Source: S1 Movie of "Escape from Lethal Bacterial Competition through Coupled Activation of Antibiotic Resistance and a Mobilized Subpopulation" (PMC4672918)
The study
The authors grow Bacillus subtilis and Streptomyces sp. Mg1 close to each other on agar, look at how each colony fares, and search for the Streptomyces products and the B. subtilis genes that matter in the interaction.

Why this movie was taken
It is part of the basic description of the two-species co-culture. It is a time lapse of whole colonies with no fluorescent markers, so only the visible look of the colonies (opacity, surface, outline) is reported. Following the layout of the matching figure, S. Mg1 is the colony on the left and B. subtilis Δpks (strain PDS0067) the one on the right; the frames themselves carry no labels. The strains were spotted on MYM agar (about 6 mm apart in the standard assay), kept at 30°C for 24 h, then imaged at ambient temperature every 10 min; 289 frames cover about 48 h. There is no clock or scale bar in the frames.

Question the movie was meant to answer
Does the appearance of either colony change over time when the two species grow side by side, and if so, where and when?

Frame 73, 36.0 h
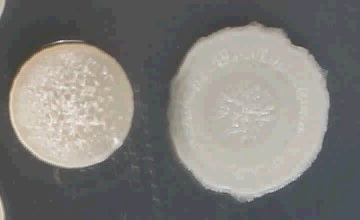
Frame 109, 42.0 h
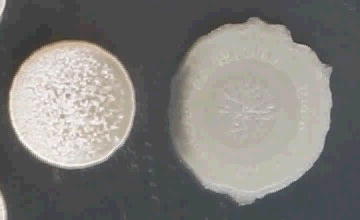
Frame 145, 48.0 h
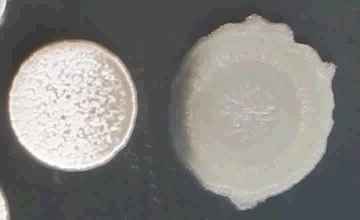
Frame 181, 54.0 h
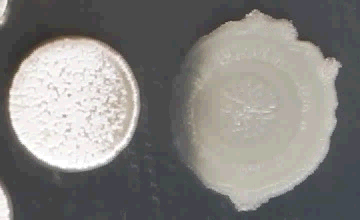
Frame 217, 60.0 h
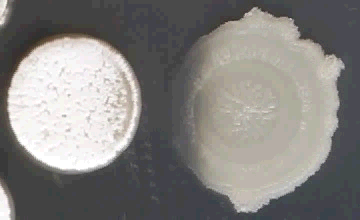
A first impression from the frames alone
Rough outgrowths arise at a few sites, two of them near the ends of the damaged arc. From about 33-36 h the frames show discrete coarse projections that become the farthest-reaching parts of the colony. The top and bottom ones sit near the transition from thinning to healthy margin, giving a lopsided D-shaped colony; the third is on the upper far side. Even radial growth would not give this. Known: sublethal antibiotics can trigger B. subtilis migration, and activating mutations in its YfiJK (LnrJK) two-component system give linearmycin resistance with altered colony form. Inference: cells exposed to a sublethal dose may be mobilised, or resistant lineages may be emerging. Growth toward unused nutrients, or inherited edge irregularities, are simpler alternatives.

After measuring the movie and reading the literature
Bacterial colony grows rough lobes beside its attacker
One Bacillus colony being dissolved on one side by a Streptomyces neighbour grew four rough lobes elsewhere on its edge, but one picture in the same paper shows five similar outgrowths beside a Streptomyces mutant that cannot make the dissolving antibiotic, so the lobes probably do not depend on that antibiotic.

The claim rests on one colony in one movie. The tests that would settle cause, replicate outlines alone and beside a targeted linearmycin mutant, and testing of lobe cells, cannot be run here.

The lobes are real. Tracing the outline in all 289 frames gives four peaks at three places: upper far flank, a top pair, and the bottom pole. They exceed adjacent margin by 1 px at 31-33 h, against noise under 0.2 px, well before the end of the movie. Three of four finish 29-36 px out, beyond any other free site. The bottom lobe finishes at 19 px and has been caught up by the far margin, which has its own late peaks of 21-22 px. The whole free edge also roughens.

The link to the damaged arc does not hold at onset. When lobes appear, thinning covers none to about 40 degrees facing Streptomyces, roughly 75-90 degrees from the top and bottom lobes; it only later widens to within 27-32 degrees. Random placement matches the final arrangement in 6-20% of draws.

The strongest evidence on cause is a printed figure. Beside S. Mg1-delta37, which makes no linearmycin and does not lyse it, the same strain bears five coarse outgrowths, one on the near side. Three are cut by the picture edge, so a neighbouring colony could be their source; two lie wholly inside. Beside wild-type S. Mg1 one large fan is seen. Linearmycin and lysis are therefore probably not needed. This is one image each, and delta37 lacks a chromosome arm while keeping other products.

Evidence against calling the lobes simply ordinary: isolated delta-pks has scallops and a few coarser lobes but no granular fans, and 36 co-cultures of other strains at 96 h show none. Pre-existing scallops predict later growth only weakly. Another Streptomyces product or plate conditions may contribute.

Beside the lobes the margin stops: 0.5 px at 105 degrees and none at 258 degrees over 48-70 h, against 7-10 px on the far side. This helps the lobes stand out. I had thought these shoulders stayed opaque, but their rims thin as well, so arrest ahead of lysis is not shown.

The paper reports motile outgrowths for resistant yfiJ mutants and resistant cells inside the lysed zone, and a later paper says mobilisation is not observed with S. Mg1. B. subtilis alone is known to make late non-genetic petals. Linearmycin-independent patchy spreading is the best reading, about 70%; the emerging-resistance and sublethal-linearmycin readings are together about 13%.

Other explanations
1. Another S. Mg1 product kept in delta37 stimulates spreading: about 12%. For: subinhibitory ribosome inhibitors mobilise B. subtilis; isolated delta-pks lacks granular fans. Against: mobilisation stated as not observed with S. Mg1, though lysis could mask it. Untested here.
2. Resistant yfiJK lineages: about 7%. For: such mutants have motile outgrowths. Against: four lobes start within about 3 h in one colony; fans occur without linearmycin; the paper's resistant isolates came from inside lysed zones. Lobe cells were never tested.
3. Sublethal linearmycin mobilises cells: about 6%. For: lobes lie in non-lysed sectors; Fig 1B extract-treated colony has a lobed free margin. Against: fans in 1 of 1 linearmycin-free co-culture. S2 disc panels show scalloped margins with both extracts.
4. Unused nutrients steer growth: compatible with the best reading, untested. 
5. Plate dryness, ambient temperature or neighbouring colonies shape the lobes: compatible, untested; other colonies are visible at the left frame corners.
6. Drift, threshold or compression: under 2%.

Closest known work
PMC4672918 (source; opened, passages): nearest; prints this colony and a linearmycin-free comparison with similar outgrowths, without discussing them in the parental strain. Left as new: only the timing and the outline measurement. 
PMC4403855 (opened, passages): B. subtilis alone makes late petal outgrowths whose cells behave as wild type on reinoculation. Same: non-genetic late edge outgrowths without a competitor. Differs: MSggN medium, larger spread, structure not resolved here. 
PMC5821984 (opened, passages): S. venezuelae induces B. subtilis migration; not observed with S. Mg1. Same: spreading near a Streptomyces. Differs: inducer and scale. 
PMC10983992, PMC13689557, PMC7023499: search openings only, not opened.

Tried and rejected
First centre distorted the profile; refitted. The 155-205 deg arc was excluded because rays reach the Streptomyces colony. My earlier claim that the stopped shoulders keep an opaque rim came out against me when the rim itself was measured and is withdrawn. Lobe placement test not significant. Inherited scallops only weakly predictive. Phase-correlation drift used only as an upper bound. Linearmycin follow-up papers not found in the open search.

